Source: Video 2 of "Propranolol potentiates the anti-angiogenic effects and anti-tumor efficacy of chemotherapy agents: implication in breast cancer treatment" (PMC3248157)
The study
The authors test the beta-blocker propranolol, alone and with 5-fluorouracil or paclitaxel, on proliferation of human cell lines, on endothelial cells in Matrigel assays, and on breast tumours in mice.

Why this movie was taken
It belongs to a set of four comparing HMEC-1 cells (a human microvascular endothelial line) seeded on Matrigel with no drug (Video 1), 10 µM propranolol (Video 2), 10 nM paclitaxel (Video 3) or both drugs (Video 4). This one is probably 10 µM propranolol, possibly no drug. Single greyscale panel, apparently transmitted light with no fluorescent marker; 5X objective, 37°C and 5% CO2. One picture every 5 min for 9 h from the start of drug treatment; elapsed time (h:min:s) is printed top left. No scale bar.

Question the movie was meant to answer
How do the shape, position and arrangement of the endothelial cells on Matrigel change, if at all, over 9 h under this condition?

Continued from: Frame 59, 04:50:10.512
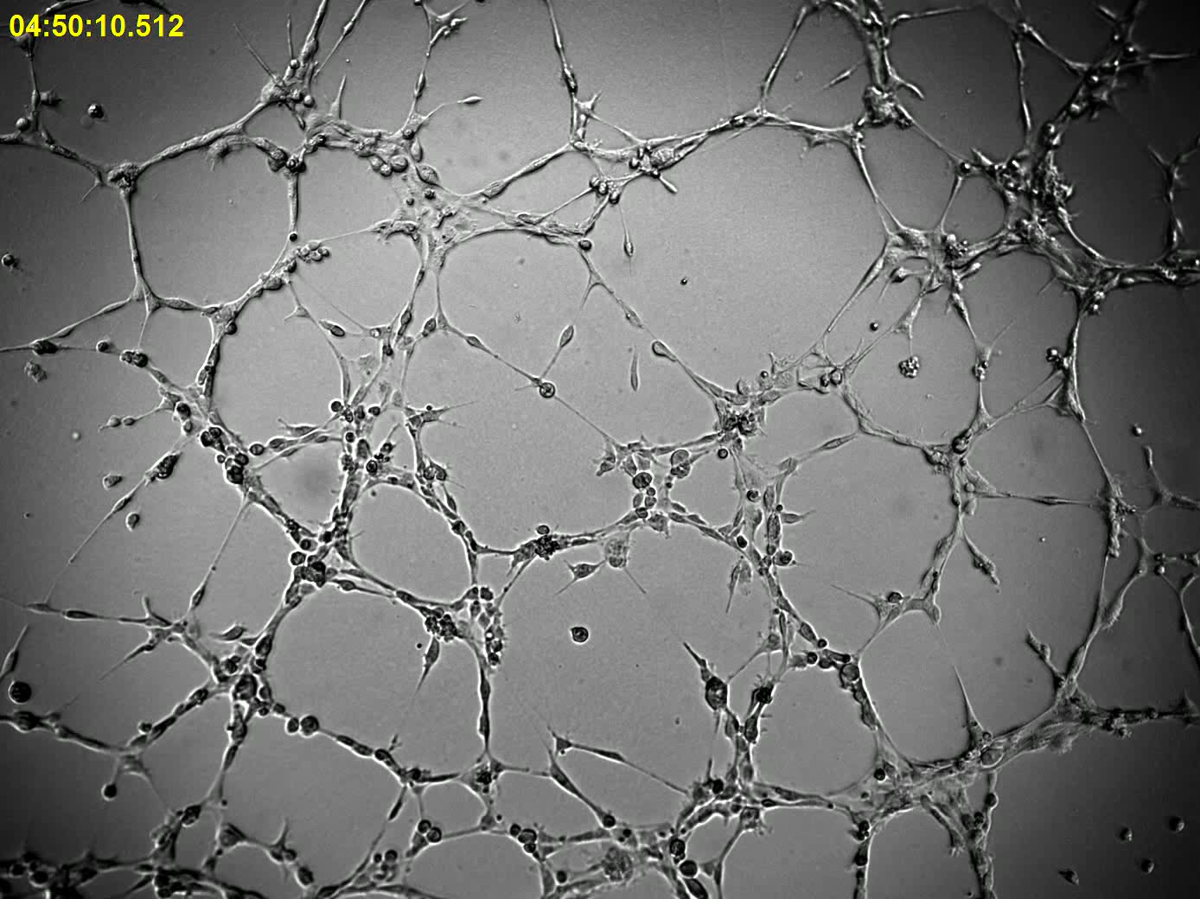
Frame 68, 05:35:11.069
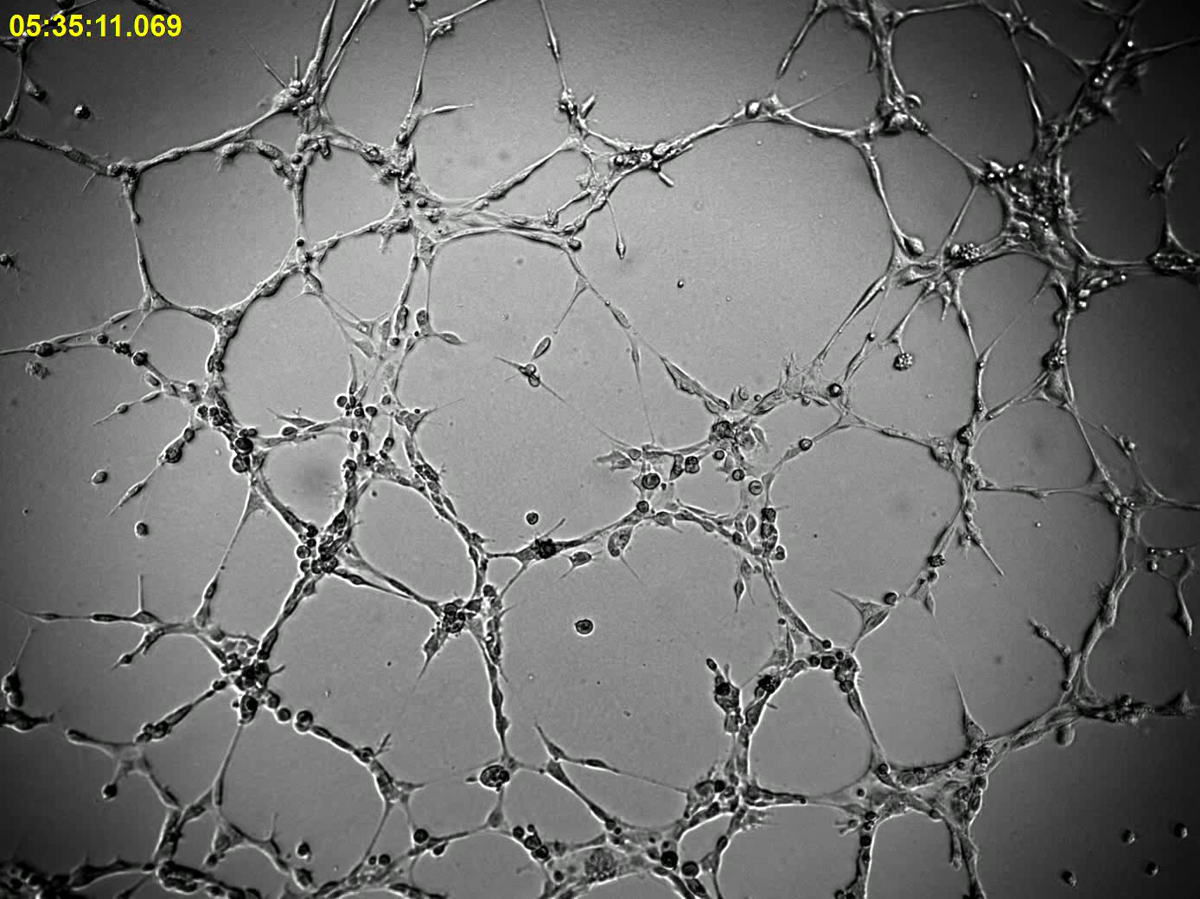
The cells are still exchanging weak bridges for shared cords. The thin bridge from the upper-left network to the central star gives way: its round knot cell puts out small blebs at 5 h 15 min and is two-lobed by about 5 h 20 min, then by 5 h 30 min its upper-left neighbour has parted from it and shortened back toward its node. That shortening suggests the link was under tension. The knot cell has probably divided and loosened its grip, though blebbing alone is possible. It now hangs mainly from the spindle above, with only a fading thread toward the star.

Just above, the opposite happens: a single thin filament across the upper-left mesh thickens into a cord by about 5 h 20 min, probably as cells pull themselves along it. The knobbly cluster beside it merges into this cord, which favours viable cells over apoptosis. The spindle stranded beside the broken diagonal cord is linked again by 5 h 35 min.

The grape-like cell at right stays knobbly for 50 minutes without forming spreading daughters, unlike the probable divisions elsewhere, so death is likelier here. It is not left alone: the neighbour's process holding it shortens by about a third and draws it toward the cord. If propranolol is present, repair continues after more than 5 h.

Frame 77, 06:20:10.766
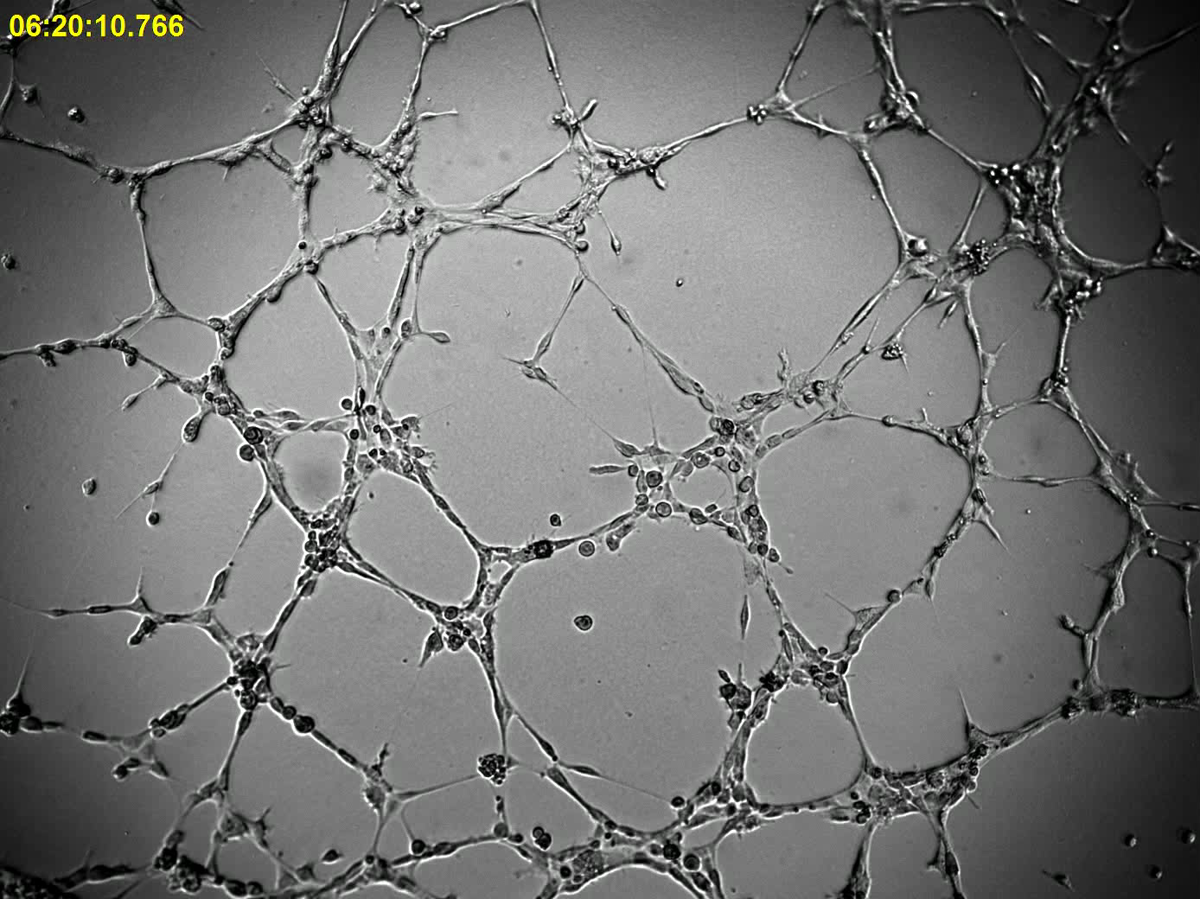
The cells are pulling loose parts of the left network into straighter cords and shifting the load to steadier neighbours. Its upper branch, a broad patch of spread cells, narrows into a Y by about 6 h, probably because the cells slide together and actomyosin tightens the cords between nodes.

The two-lobed knot cell near the central star flattens and grows tapered processes by 6 h, one joining the thread back to the star. Division with respreading daughters fits best, though recovery from blebbing remains possible.

Below the left network, a node cell that had drawn in from a spread, polygonal shape to a rounded one bursts into blebs at about 6 h 05 min and is grape-like by 6 h 15 min. This follows the round-then-bleb sequence of the probable divisions, but death is possible. The cord above it meanwhile comes within reach of the large spindle beside it, whose far end is already on the dense lower strand. A knobbly cluster on the upper-left node also appears by 5 h 45 min and largely subsides by 6 h 20 min, so blebs are weak evidence of death.

If propranolol is present, tightening and rerouting persist.

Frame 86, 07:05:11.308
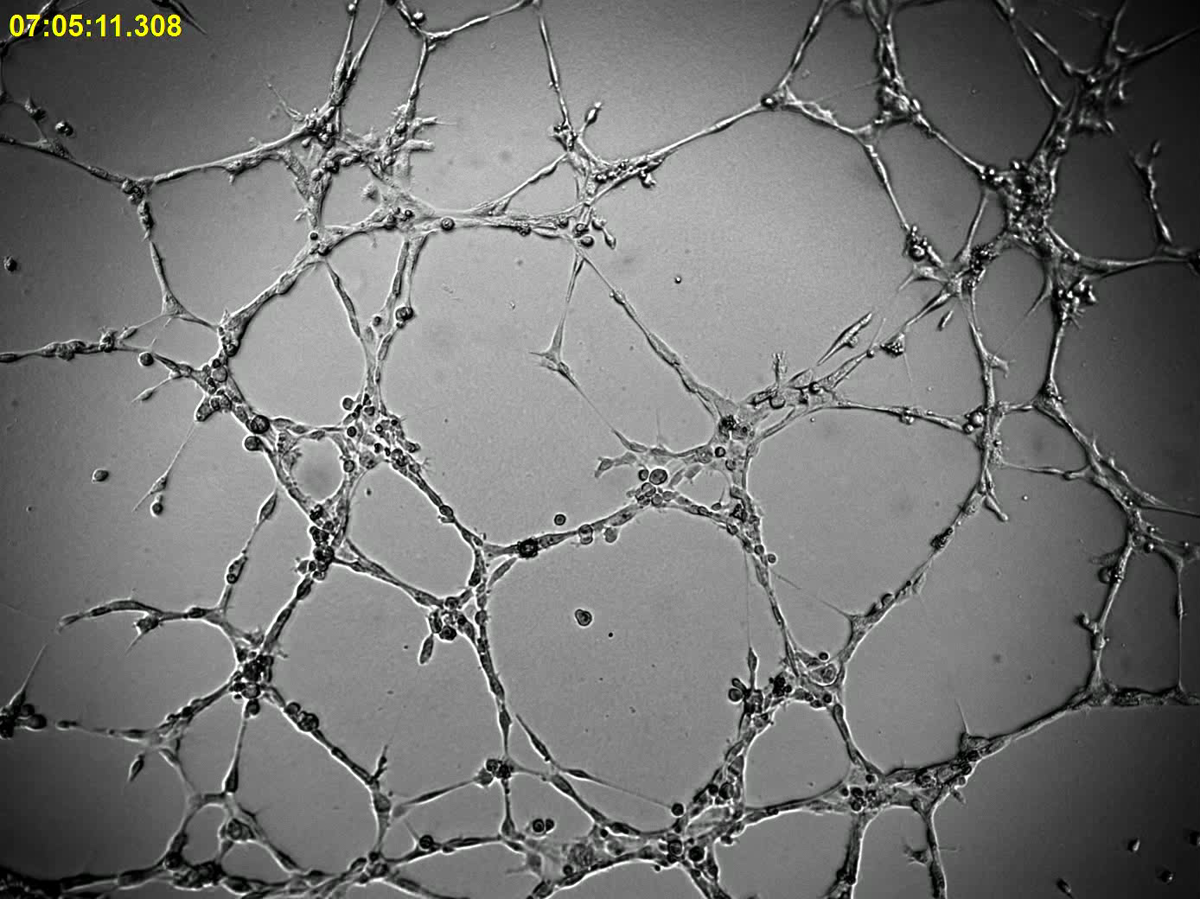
The cells are now drawing the network into fewer, tighter cords, shrinking small meshes and absorbing side branches. The parallel strands between the upper-left node and upper chain merge into a narrower cord, and the small ring in the left network closes in, as expected if actomyosin keeps pulling while cells slide along one another. The spindle on the Y's right arm that lost its bridge at 5 h 30 min rounds up by about 6 h 35 min and sits on the cord by 7 h, so a failed bridge cell can be reabsorbed.

The likely daughters near the central star merge with the spindle above into a three-pointed junction, held by a thin process to the star below and another to the upper chain, so a bridge stands here again. Right of the star, one of two parallel diagonal strands parts by 7 h 05 min, but its partner still spans the gap: redundancy protects the network.

The grape-like node cell below the left network settles into lobes, and by 6 h 50 min one lobe flattens and grows short spikes beside a dark cluster, while strands join it above and below. Respreading favours division or recovery over death. If propranolol is present, contraction and repair persist past 7 h.

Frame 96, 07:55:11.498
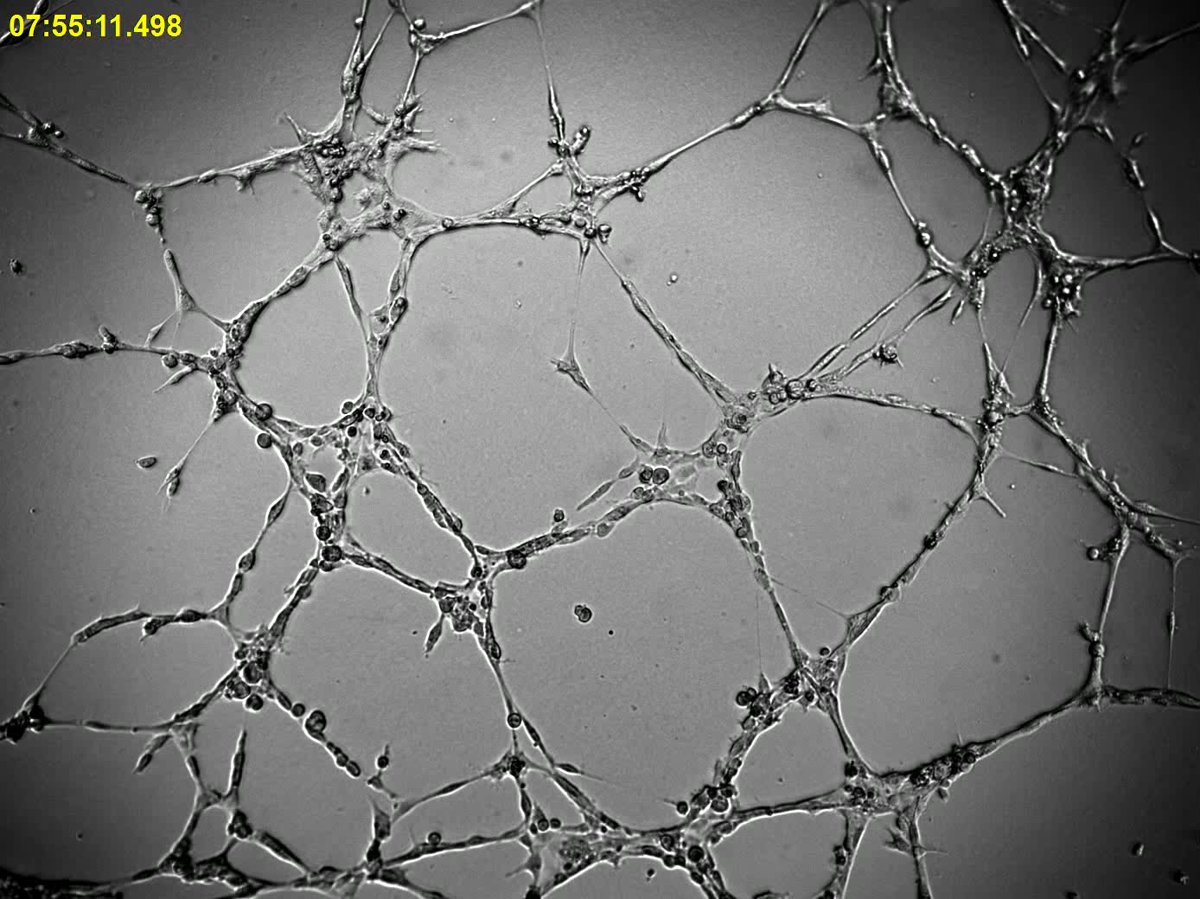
The cells are still repairing and shedding links, and overall spacing changes little: the thick cords hold while thin ones turn over. Right of the central star, the strand that had parted spans the gap again by about 7 h 30 min as its spindle cells stretch straight. At far left, a free-ended branch joins the lower-left cluster, closing a new mesh. The three-pointed junction's upper process thins or breaks by 7 h 15 min, then reappears as a fine thread from about 7 h 30 min, so the bridge I called restored is only marginally stable.

Other links fail. At lower left, a cord descending from the node parts by 7 h 55 min, and a nearby spindle loses its upper contact, probably because contraction outpaces adhesion. Cells also move into the small left ring, filling its space.

At far left, an isolated cell shifts toward the network and elongates, perhaps by crawling or with strained gel. If propranolol is present, late recruitment and repair continue.

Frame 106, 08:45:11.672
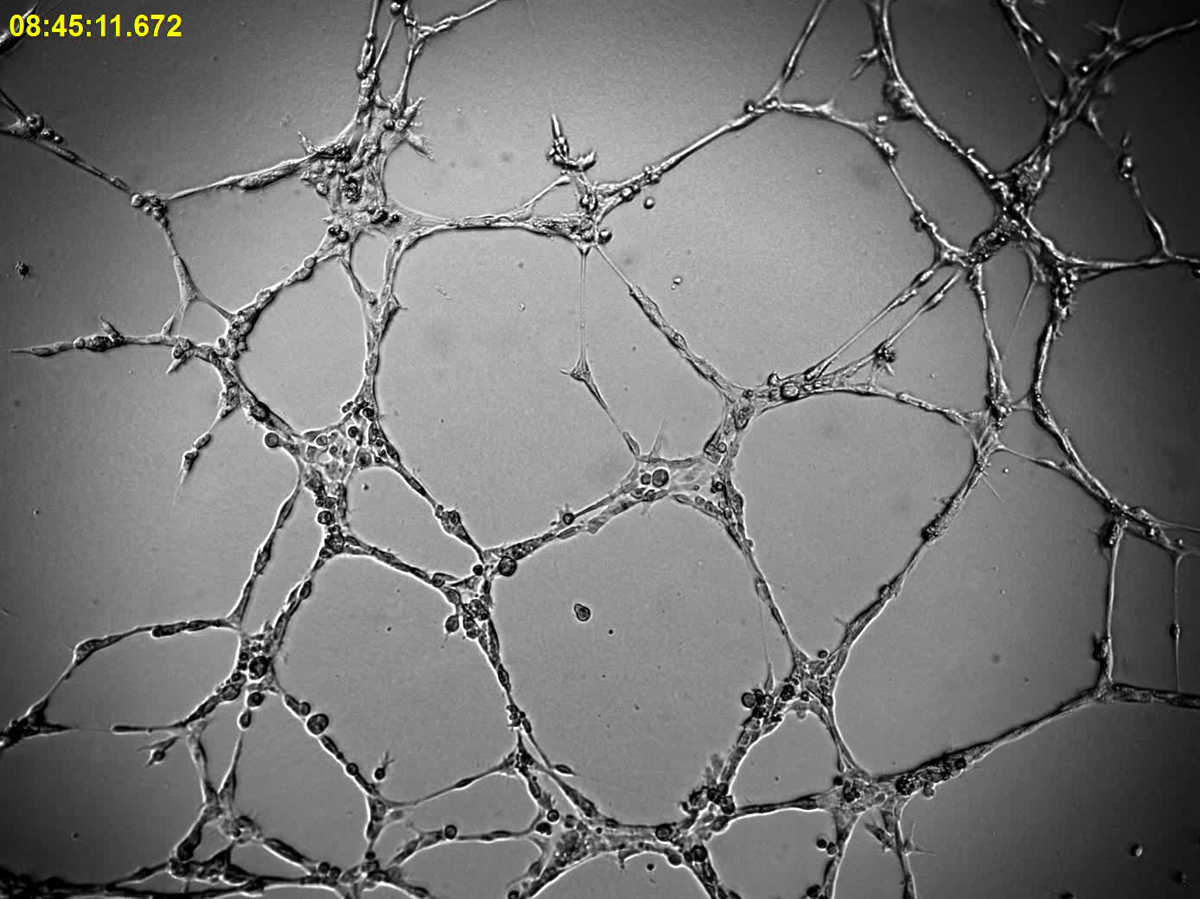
The cells are thickening nodes and merging neighbouring cords while peripheral threads still fail and re-form. In the left network, cells largely fill the small ring by about 8 h 20 min, leaving a patch of tightly packed polygonal cells, and the central star's gap fills in a similar way. Two strands below the upper-left node zip together, their junction moving up toward the node; cell contacts probably spread as tension draws the strands together.

The isolated far-left cell completes its approach: it touches a short side branch of the left network by about 8 h 20 min and lies in line with it by 8 h 45 min. Late recruitment thus adds cells that were never in an early chain.

At lower left, the parted cord and the spindle's upper contact are restored, so those failures were temporary. Nearby, the horizontal link closing the new mesh thins to a faint thread as its tip draws back. The upper chain's upward tether, by 8 h 10 min, and the far-left cord, by 8 h 45 min, become free-ended and shorten, consistent with release of tension. The three-pointed junction's thread holds and straightens, making that bridge steadier than I judged.

If propranolol is present, the network persists and remodels near 9 h; any partial effect needs the control.

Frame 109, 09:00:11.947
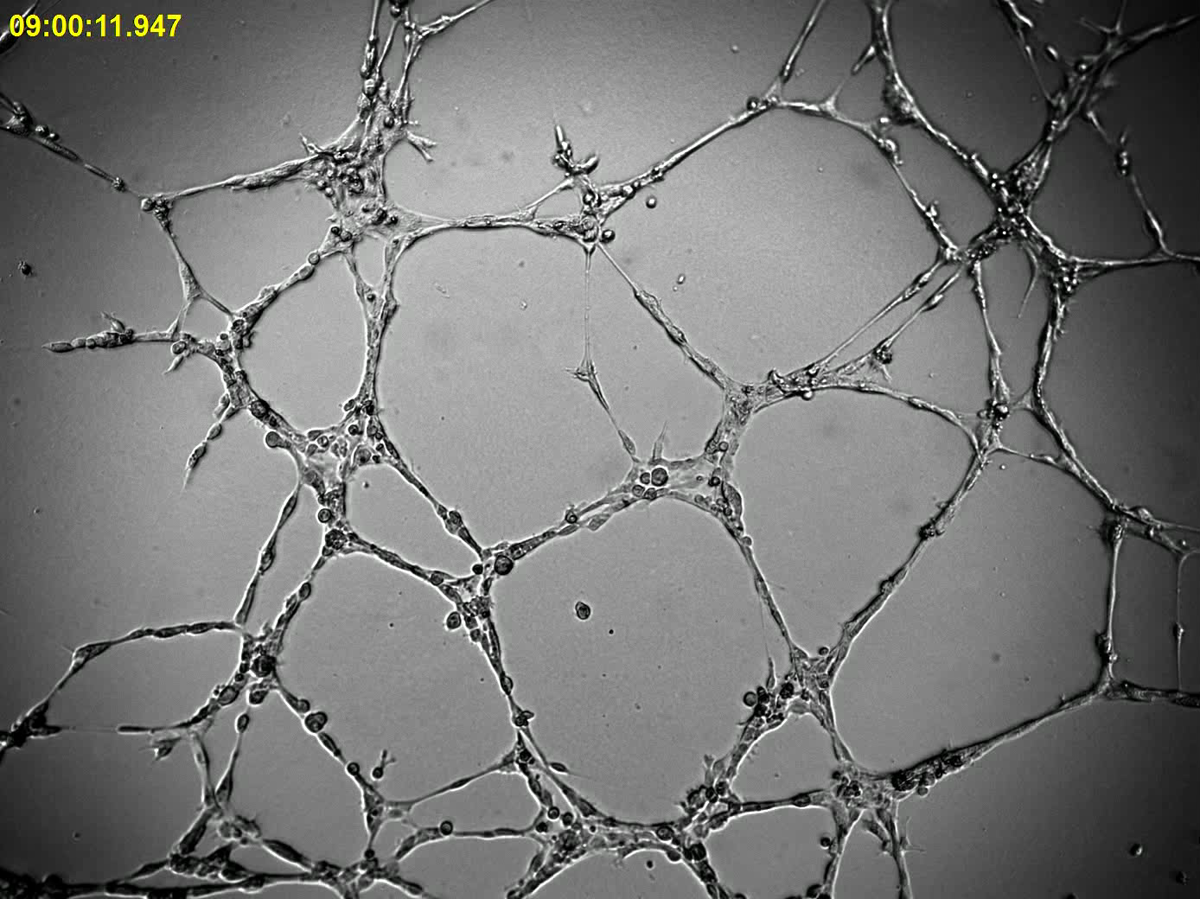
The cells end the recording with a standing network whose main cords and nodes hold while weak links still fail. The far-left free-ended cord keeps shortening toward its node, as expected when a contractile strand has lost its outer anchor. Right of centre, a thin strand beneath the large right-hand node parts and leaves a short spike, while the thicker cords beside it stay intact. In the left network, the packed polygonal cells partly flatten into a smoother patch across the former ring, probably by spreading over the gel and one another.

On the cord right of the central star, a large round cell turns into a knobbly cluster by about 8 h 55 min; division with blebbing or early death would both fit. The three-pointed junction's thread still holds.

If propranolol is present, cells on this gel still build and maintain a network to 9 h; whether it is slower, sparser or less stable needs the no-drug movie.

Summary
HMEC-1 cells build this network mainly by rearranging: they grip the gel, extend toward neighbours, join and pull. Known angiogenesis-on-Matrigel work implicates integrins, actomyosin and cadherin junctions, none of which is visible here.

The cells start round and scattered (0 h). By 20-45 min many carry spikes or become spindles and form short chains. By 1 h 25 min these branch into cords, and by 2 h some enclose meshes, though many gaps remain. From about 2 h 20 min single elongated cells bridge larger spaces, and by about 4 h a polygonal network covers the field.

The number of enclosed spaces then stays roughly level to about 7 h and falls to about 18 by 9 h, as the cells merge parallel strands, reabsorb side branches and fill small meshes. Thin links repeatedly part and re-form while main cords hold, probably because many cells share the load. Several cells probably divide inside the cords without breaking them. The network still stands at 9 h.

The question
The movie answers the descriptive question clearly. Cells change from round to spindle- or star-shaped (0 h to 45 min), gather into cords and the first meshes (2 h), form a network across the field (4 h), and tighten it into fewer, larger meshes (9 h).

It answers the drug question only partly. The file's place in the numbered series makes 10 µM propranolol likely. If so, the drug does not prevent adhesion, elongation, network assembly or maintenance over 9 h. Compared with the first movie of the set, probably no drug, assembly here looks slower: that field has most of its meshes by 3 h 25 min, whereas this one is still gaining some to 4 h 50 min. It also coarsens less, ending with about 18 enclosed spaces against 9-10, which are larger there. That suggests slower assembly and coarsening, not a sparser network. It is one field per condition, with seeding not matched or counted reliably, so it could be field-to-field variation. In other work, propranolol reduced tubule formation by human brain microvascular cells (reviewed in PMC5102691). The third and fourth movies, probably paclitaxel alone and with propranolol, end with far fewer meshes, so this assay can show strong inhibition, and none is seen here.

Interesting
1. Free-ended cords shorten after losing an anchor (upper chain's tether from about 8 h 10 min, far-left cord 8 h 45 min to 9 h), suggesting stored tension. I am fairly confident of the shortening, less of its cause; active retraction could look similar. Laser-cutting cords with and without a myosin inhibitor, with beads in the gel, would test it.

2. Cells fill the small left ring and the central star's gap (7 h 05 min to 9 h), turning meshes into packed nodes. Small meshes may close by contraction or by cells spreading inward. I am confident of the filling, unsure of the mechanism. Labelled nuclei, actin and VE-cadherin would separate these.

3. Most blebbing here probably marks division, not death. In a left cord a cell rounds (3 h 10 min), shows a metaphase-like bar, blebs (3 h 50 min), forms two bodies and respreads by 4 h 30 min, and other cells show parts of the same sequence. One exception at right turns grape-like at 4 h 45 min and never clearly splits or respreads, so it may be dying. Confidence is moderate to high for division without a DNA label. A histone label with a caspase reporter, imaged faster, would decide.

